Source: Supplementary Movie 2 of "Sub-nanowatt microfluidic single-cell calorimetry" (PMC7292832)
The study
The authors build a chip calorimeter to measure the heat given off by single living cells of the ciliate Tetrahymena thermophila (strain SB210). The chip has a serpentine channel on a silicon substrate, leading to a straight parylene channel suspended in vacuum, with a Bi–Pt thermopile and a Pt heater under its middle.

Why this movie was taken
It documents the injection step of the measurement procedure. Per the methods, cells were fed 40 nm iron oxide nanoparticles, and two permanent magnets in the sample stage meet below the middle of the suspended channel. Light microscopy under LED illumination, with no fluorescent marker; colours are not reporters. Single panel, with the printed label "Cell injection"; the view differs between the start (serpentine channel) and the end (straight channel with metal lines). The channel's inner cross-section is 35 × 50 µm. No clock or scale bar is visible in the first and last frames; frame interval and injection flow rate for this movie are not stated.

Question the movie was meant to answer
How does an injected cell behave along the channel, and where does it go?

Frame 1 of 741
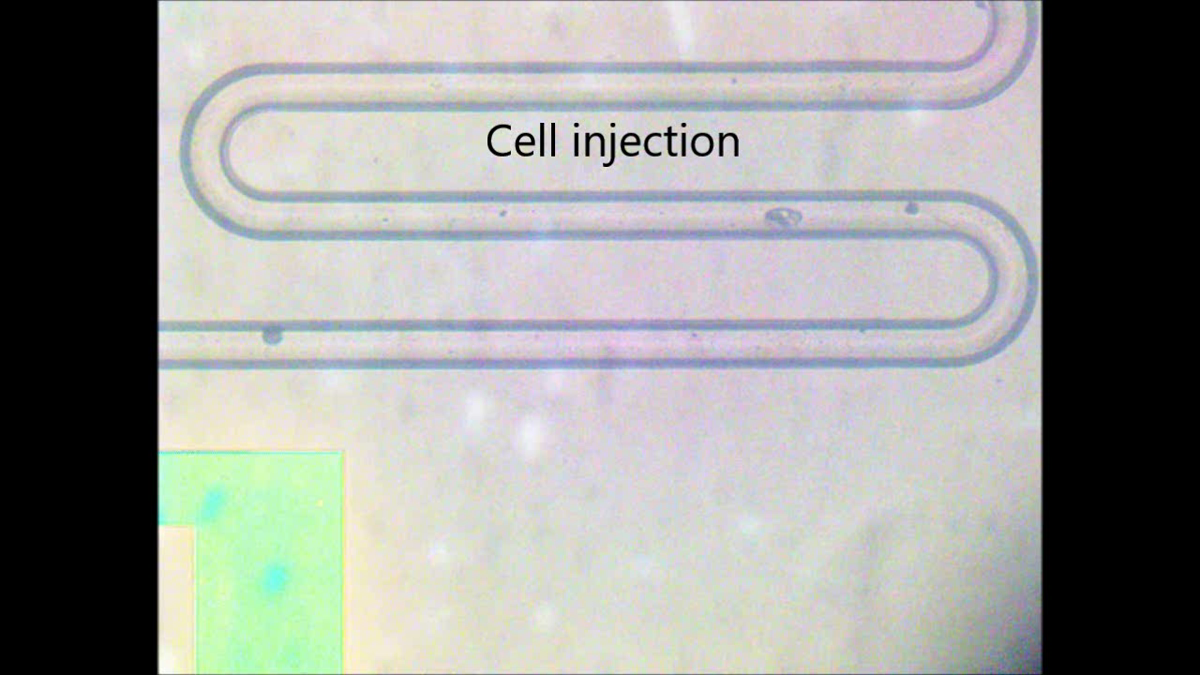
A single *Tetrahymena thermophila* cell has entered the serpentine channel and is still upstream of the suspended measuring section. The oval body in the middle run is almost certainly this cell: its long axis lies nearly along the channel, it is about twice as long as wide, and it fills roughly two thirds of the lumen's width, as expected for a ciliate a few tens of micrometres long. Its surface carries rows of motile cilia, too fine to resolve here, whose ATP-driven dynein motors power swimming. An oral apparatus near the anterior end sweeps particles into food vacuoles, the known route by which these cells take up material such as the iron oxide nanoparticles they were fed. The dark patches inside the cell could be particle-filled vacuoles, but without a label ordinary vacuoles or refractile cytoplasm look similar.

Respiration and ATP use by cilia, ion pumps and biosynthesis release the heat the calorimeter is built to measure. First the cell must reach the thermopile, so the movie asks how flow, its own swimming and, near the magnets, the pull on its iron load combine to move and place it. The cell looks intact and has a little room to turn, since its length is close to the channel's width, but one frame cannot show whether it is swimming or being carried. The smaller dark bodies nearby lack its form and are probably debris.

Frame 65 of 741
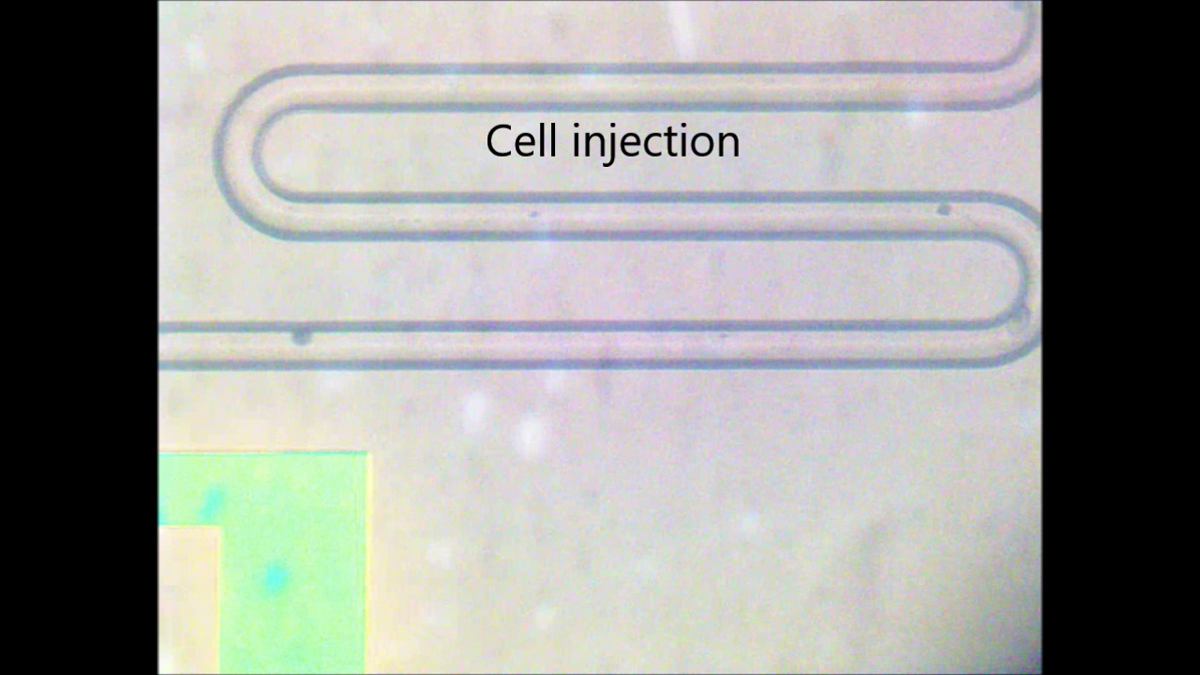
The cell stays almost still at first, then begins moving and travels downstream. It holds its place and orientation until about frame 33, edges forward by frame 44, then passes the small body near the bend by frame 54, and by frame 65 is well round the turn beside its inner wall. Onset of injection flow is the likeliest cause, because free *Tetrahymena* usually swim continuously and a steady rest followed by one-way travel suits passive carriage. A swimming burst or release from loose contact with the wall could look similar, and the unresolved cilia cannot decide it. The other dark bodies do not report flow: they keep their places along the channel, moving only with the stage shift, so they are probably stuck to the walls.

In the bend the cell looks rounder and fainter, probably because it is tilted or blurred by motion. It shows no clear sign of damage. The magnets below the measuring section need not be invoked for this movement.

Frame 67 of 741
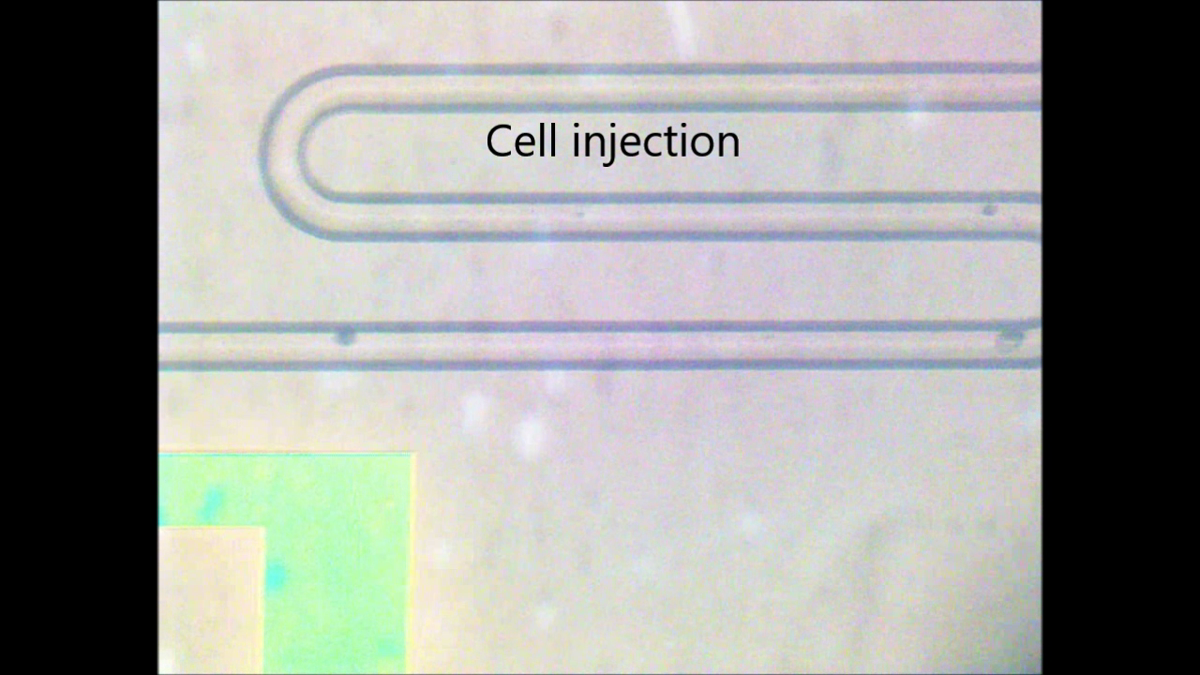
The cell leaves the bend and enters the next straight run, still heading downstream. The stage has shifted, so the cell barely changes place in the view, but against the channel it advances by more than one channel width, perhaps two body lengths, in only two frames. This looks faster than its passage through the bend and suits carriage by injection flow, although the cell's own swimming could add to it. The bodies stuck to the walls keep their places on the chip, so the displacement belongs to the cell.

Its outline is oval again and set obliquely to the channel axis, supporting the earlier idea that tilt or blur made it look round. The flow is slower near the walls than at mid-channel, and that shear probably helps turn it; ciliary steering could do the same. Denser material lies toward one side, possibly food vacuoles, but the nearby wall shadow makes iron loading impossible to judge. The cell appears intact.

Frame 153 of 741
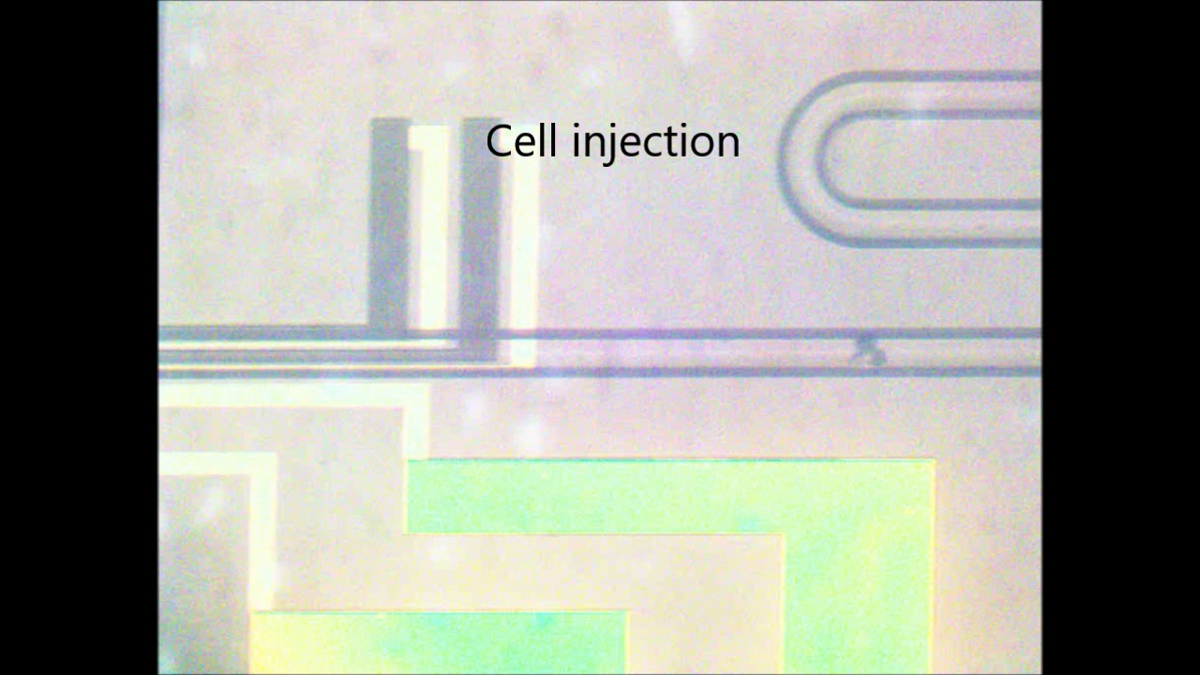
The cell travels about 17 channel widths down the straight run, but unevenly. Measured against the chip, it moves fast to about frame 81, slows by frame 96, barely moves between frames 107 and 119, then speeds up again from about frame 123 and draws level with the dark body on the wall by frame 153. That body has not moved relative to the chip, so it is indeed stuck and cannot show whether the flow also slowed. Uneven injection flow is probably the main cause, though the cell could have swum against the current or brushed the wall. A magnetic pull growing steadily toward the measuring section would not by itself explain this stop-and-go.

As it slows, the cell changes its appearance from a pale oval to a crescent, with a dense body at its upstream end and a thin curved rim trailing round the pale cytoplasm ahead. It has this form by about frame 89 and keeps it while nearly still and while moving fast, so the cell has probably rolled or tilted so that one edge of its cortex is refractile; real bending is possible. The dense material could be food vacuoles gathered at the rear of a cell facing downstream, but neither polarity nor iron is resolved. Beside the stuck body the two images merge, so contact is uncertain.

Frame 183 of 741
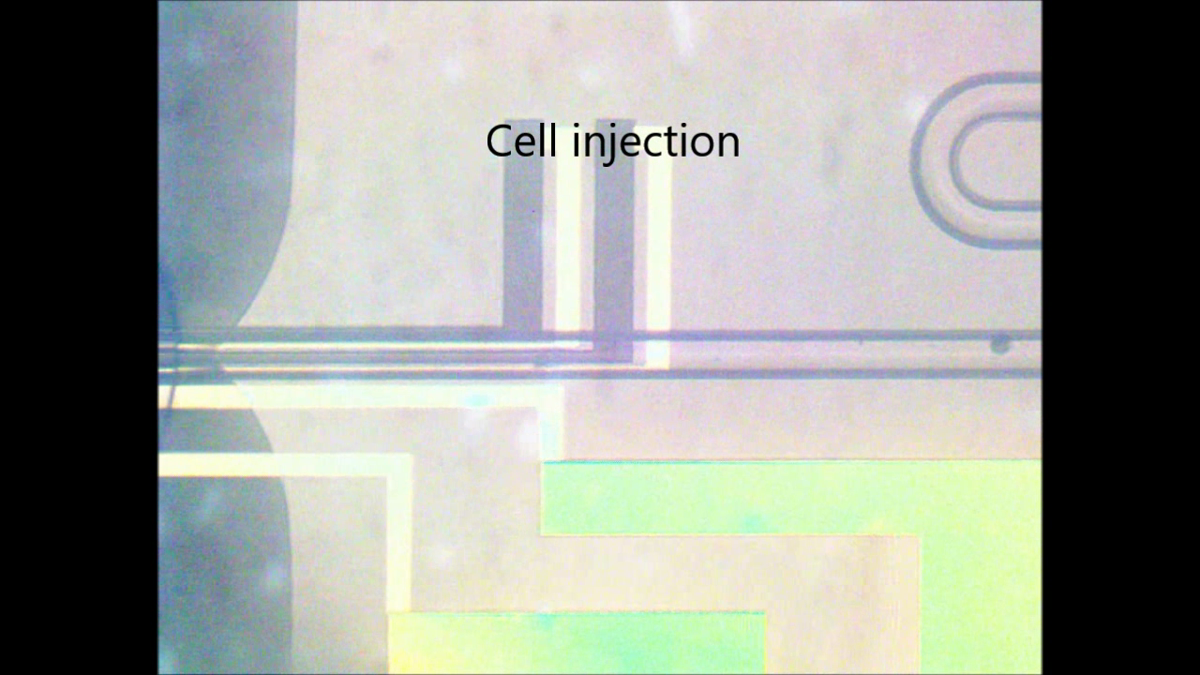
The cell squeezes past the body stuck to the wall, lingers against it, then breaks away and runs downstream. Between frames 153 and 168 it only shifts from beside the body to just beyond it, still touching it in the image. By frame 173 it is clear by one to two channel widths, and by frame 178 it is some six widths away near mid-channel, faint and probably motion-blurred. A dark smudge among the metal lines at frame 183 is probably the cell, though the metal hides its outline.

This hold and release makes adhesion or snagging at the body likely here, and weakens my earlier emphasis on uneven flow alone; a lull in flow remains possible. Once free, the cell would meet faster mid-channel flow, which could explain its acceleration without magnetic pull, although swimming or the magnets may contribute. The cell's crescent outline, dense at the upstream end with a thin curved rim ahead, is the one it already had before reaching the body and still has once clear at frame 173. Contact with the body therefore did not produce it, and an oblique or rolled view of the cell is likelier than squeezing. The cell leaves without visible rupture.

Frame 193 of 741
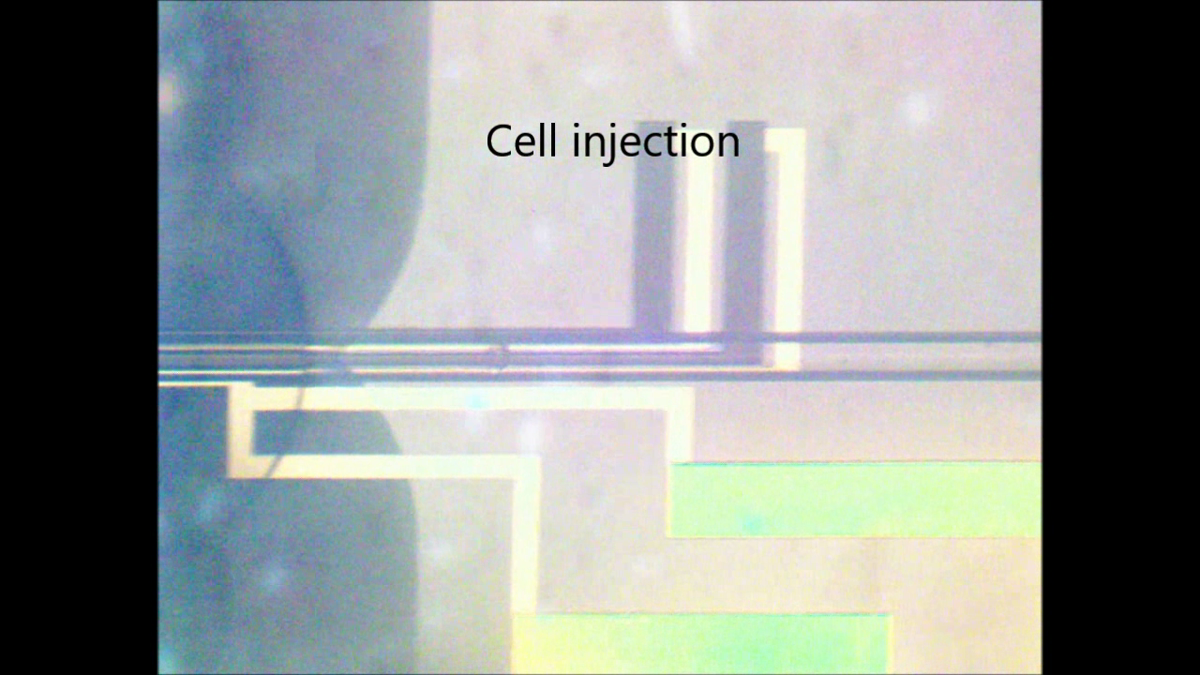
The cell keeps moving downstream along the sensor leads, toward the suspended measuring section. Its outline moves past the metal from frame to frame, which confirms that the smudge at frame 183 was the cell. Measured against the chip, it covers about four channel widths in ten frames, on average roughly half its speed just after it broke away from the stuck body. Its steps are uneven, from less than half a width to about one and a half per two frames, but the stage shifts unevenly in the same frames, so uneven frame timing may account for much of this.

The cell also shifts from near the wall beside the leads toward mid-channel, and its larger steps come as it does so. Faster flow away from the wall could explain that, but with uncertain frame timing a real change of speed is not established. The sideways drift could come from ciliary steering, or from shear turning a cell that nearly fills the lumen. Magnetic pull need not be invoked, since the cell shows no sustained acceleration as it approaches the magnets. It looks compact and rounded, without the earlier crescent shape, so that appearance was probably a matter of orientation, but the metal lines hide its vacuoles and cilia.

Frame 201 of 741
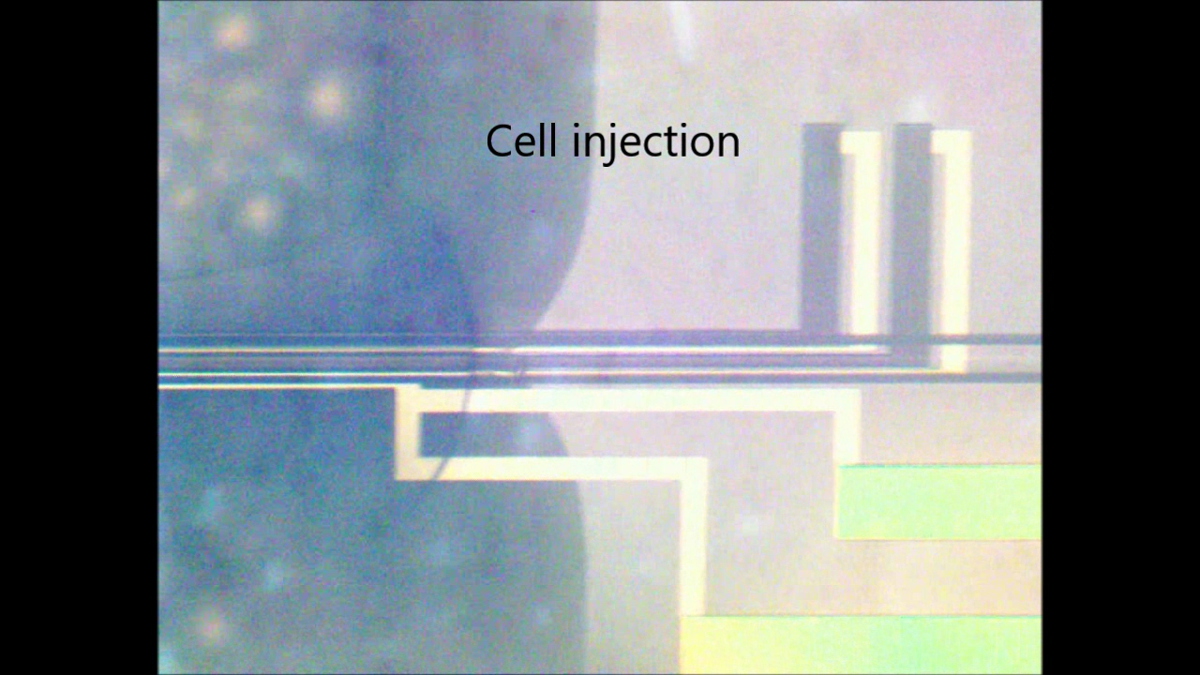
The cell keeps heading toward the measuring section but slows as it drifts from mid-channel to the wall beside the lower sensor leads. Against the chip it covers about two channel widths by frame 196, a little over one more by frame 200, and almost nothing into frame 201. It has just crossed the edge of the dark area, probably where the substrate beneath the channel is opened and the suspension begins.

Flow is slowest at the wall, so drifting out of the central stream could by itself slow a passively carried cell; a lull in injection would look the same. In other work *Tetrahymena* slides along surfaces because cilia touching the wall beat less effectively, so active wall-seeking is also possible. The slowing gives no sign of a growing magnetic pull along the channel. The cell now appears as a thin, slanted form, but wall shadow and metal hide its outline, so neither a shape change nor adhesion can be claimed.

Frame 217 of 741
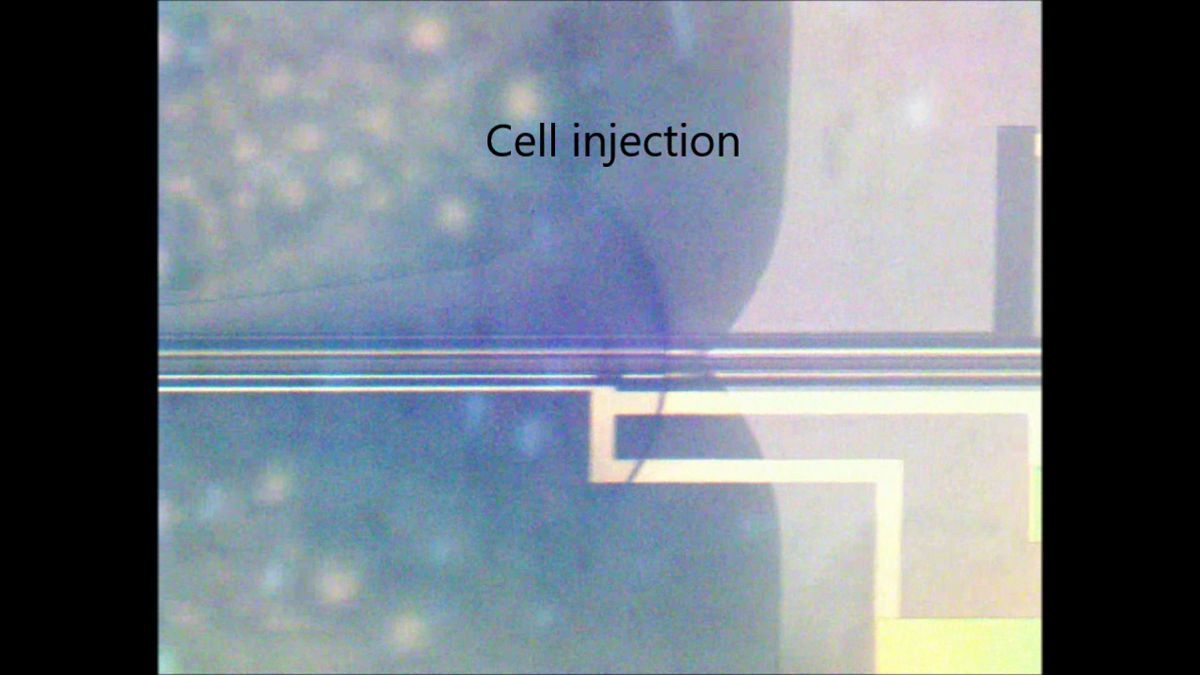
The cell resumes its drift downstream instead of becoming firmly stuck at the wall. It keeps its near-stop beside the lower lead until about frame 205, hardly moving as it passes the fixed break in the channel lines at the dark edge. It then moves on faster and slows again, ending about two and a half channel widths beyond its place at frame 201. There its dark form interrupts the lower line past the curved edge in the substrate, near the corner of the sensor lead. Its average pace is slower than before it neared the wall.

Slow flow near the wall, a weaker injection or ciliary sliding along the surface could each explain this pace. The cell was not firmly attached, because it left the wall contact without any visible change in its surroundings. Nothing here demands magnetic capture: the cell shows no sustained acceleration, and the magnets meet farther on, below the middle of the suspended channel. Its faint outline cannot reveal posture, ciliary activity or iron load.

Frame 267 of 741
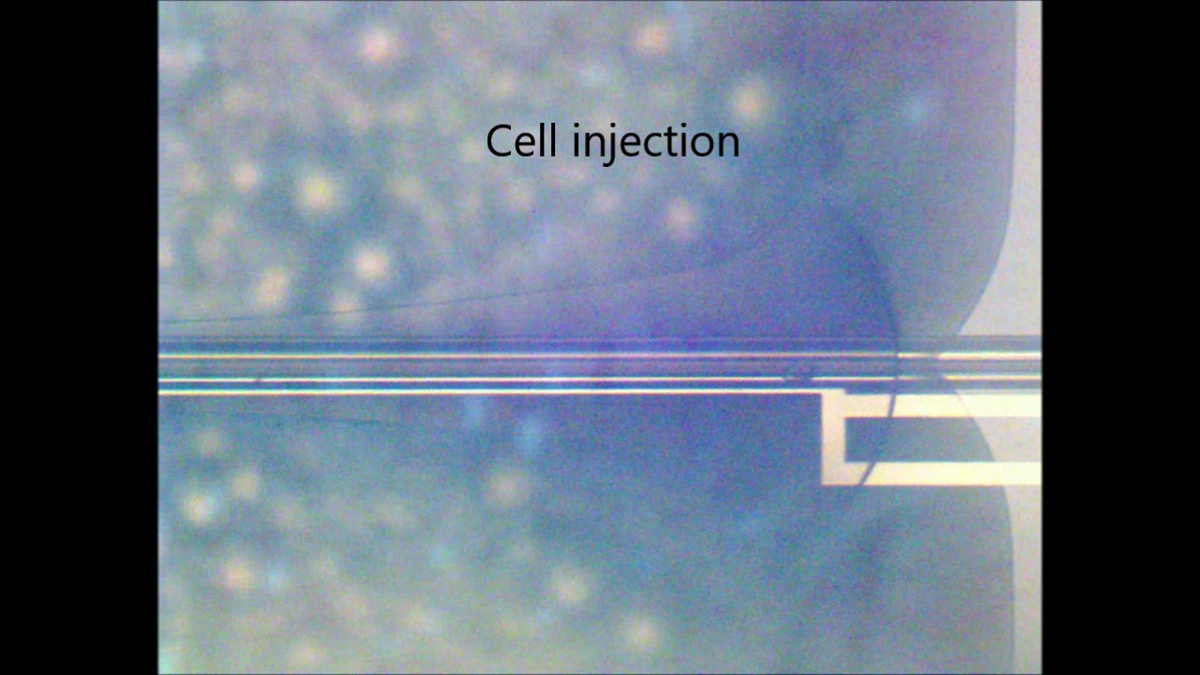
The cell creeps a little farther downstream and then settles against the channel wall on the lead side. Relative to the chip it advances only about one channel width, nearly all by frame 242, and from there to frame 267 it holds its place just past the lead corner. Its dark form is now clearer and rounder, which supports the identification at frame 217, and its slow drift has ended in a hold.

Free *Tetrahymena* normally swim several body lengths per second, so a cell that stays put is probably not swimming effectively. Loose adhesion, ciliary contact with the wall or a lull in injection could each explain this. Flow cannot be judged independently: a small dark body farther downstream also keeps its place, so it is probably stuck. The magnets are not drawing the cell along the channel at a visible rate here, although a downward pull that presses it onto the floor would not show from above. The cell shows no rupture.

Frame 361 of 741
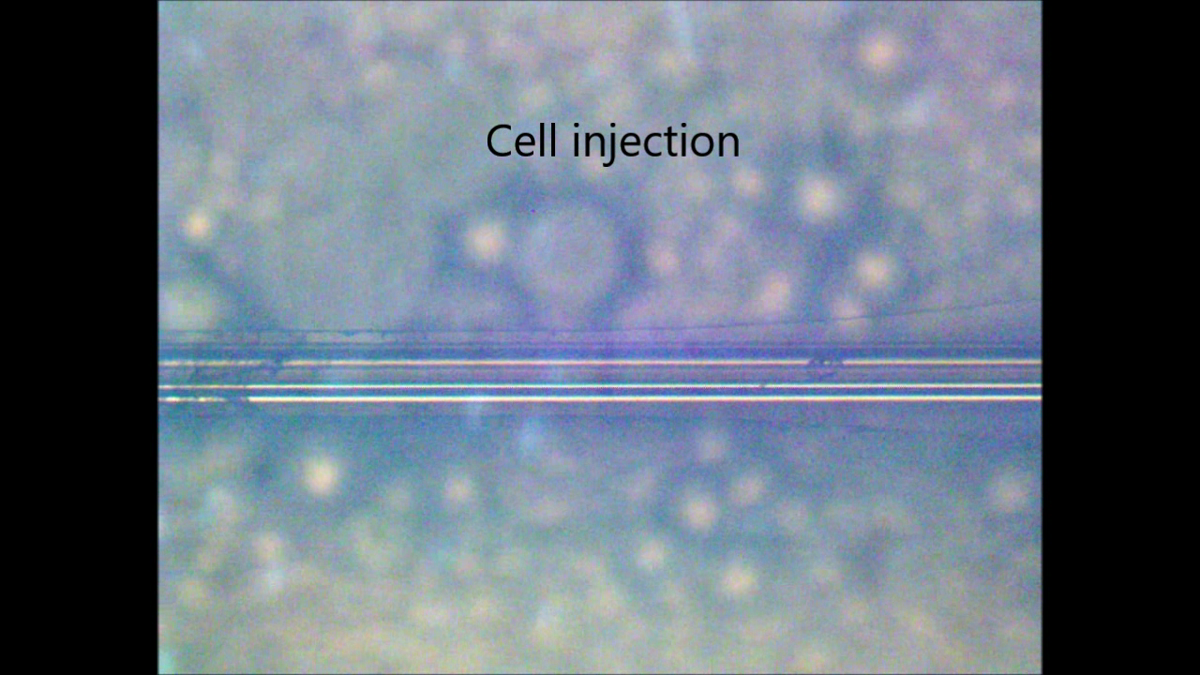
The cell frees itself from the lead-side wall, crosses the channel and travels about a dozen body lengths farther downstream, so the earlier hold was reversible. It moves fastest around frames 283–287 and slows steadily after that. On the way it lies obliquely across the lumen, its dark parts reaching both sides at frames 287–295, and by frame 303 it is on the opposite side. By frame 311 it lies along that wall and nearly stalls until about frame 345, then runs on, ending just upstream of the small stuck body.

Fast travel while away from the wall and stalling against it fit carriage by laminar flow. The cell is about as long as the channel is wide and fills some two thirds of it, so changing walls moves its centre by only about a quarter of its length. Tumbling in shear could do this; ciliary steering could too, and the frames do not separate them. Its later run along the wall shows that position alone does not set its speed; changing injection flow, swimming or brief adhesion could. Magnetic pull alone would not explain this stop-and-go. The cell shows no visible rupture.

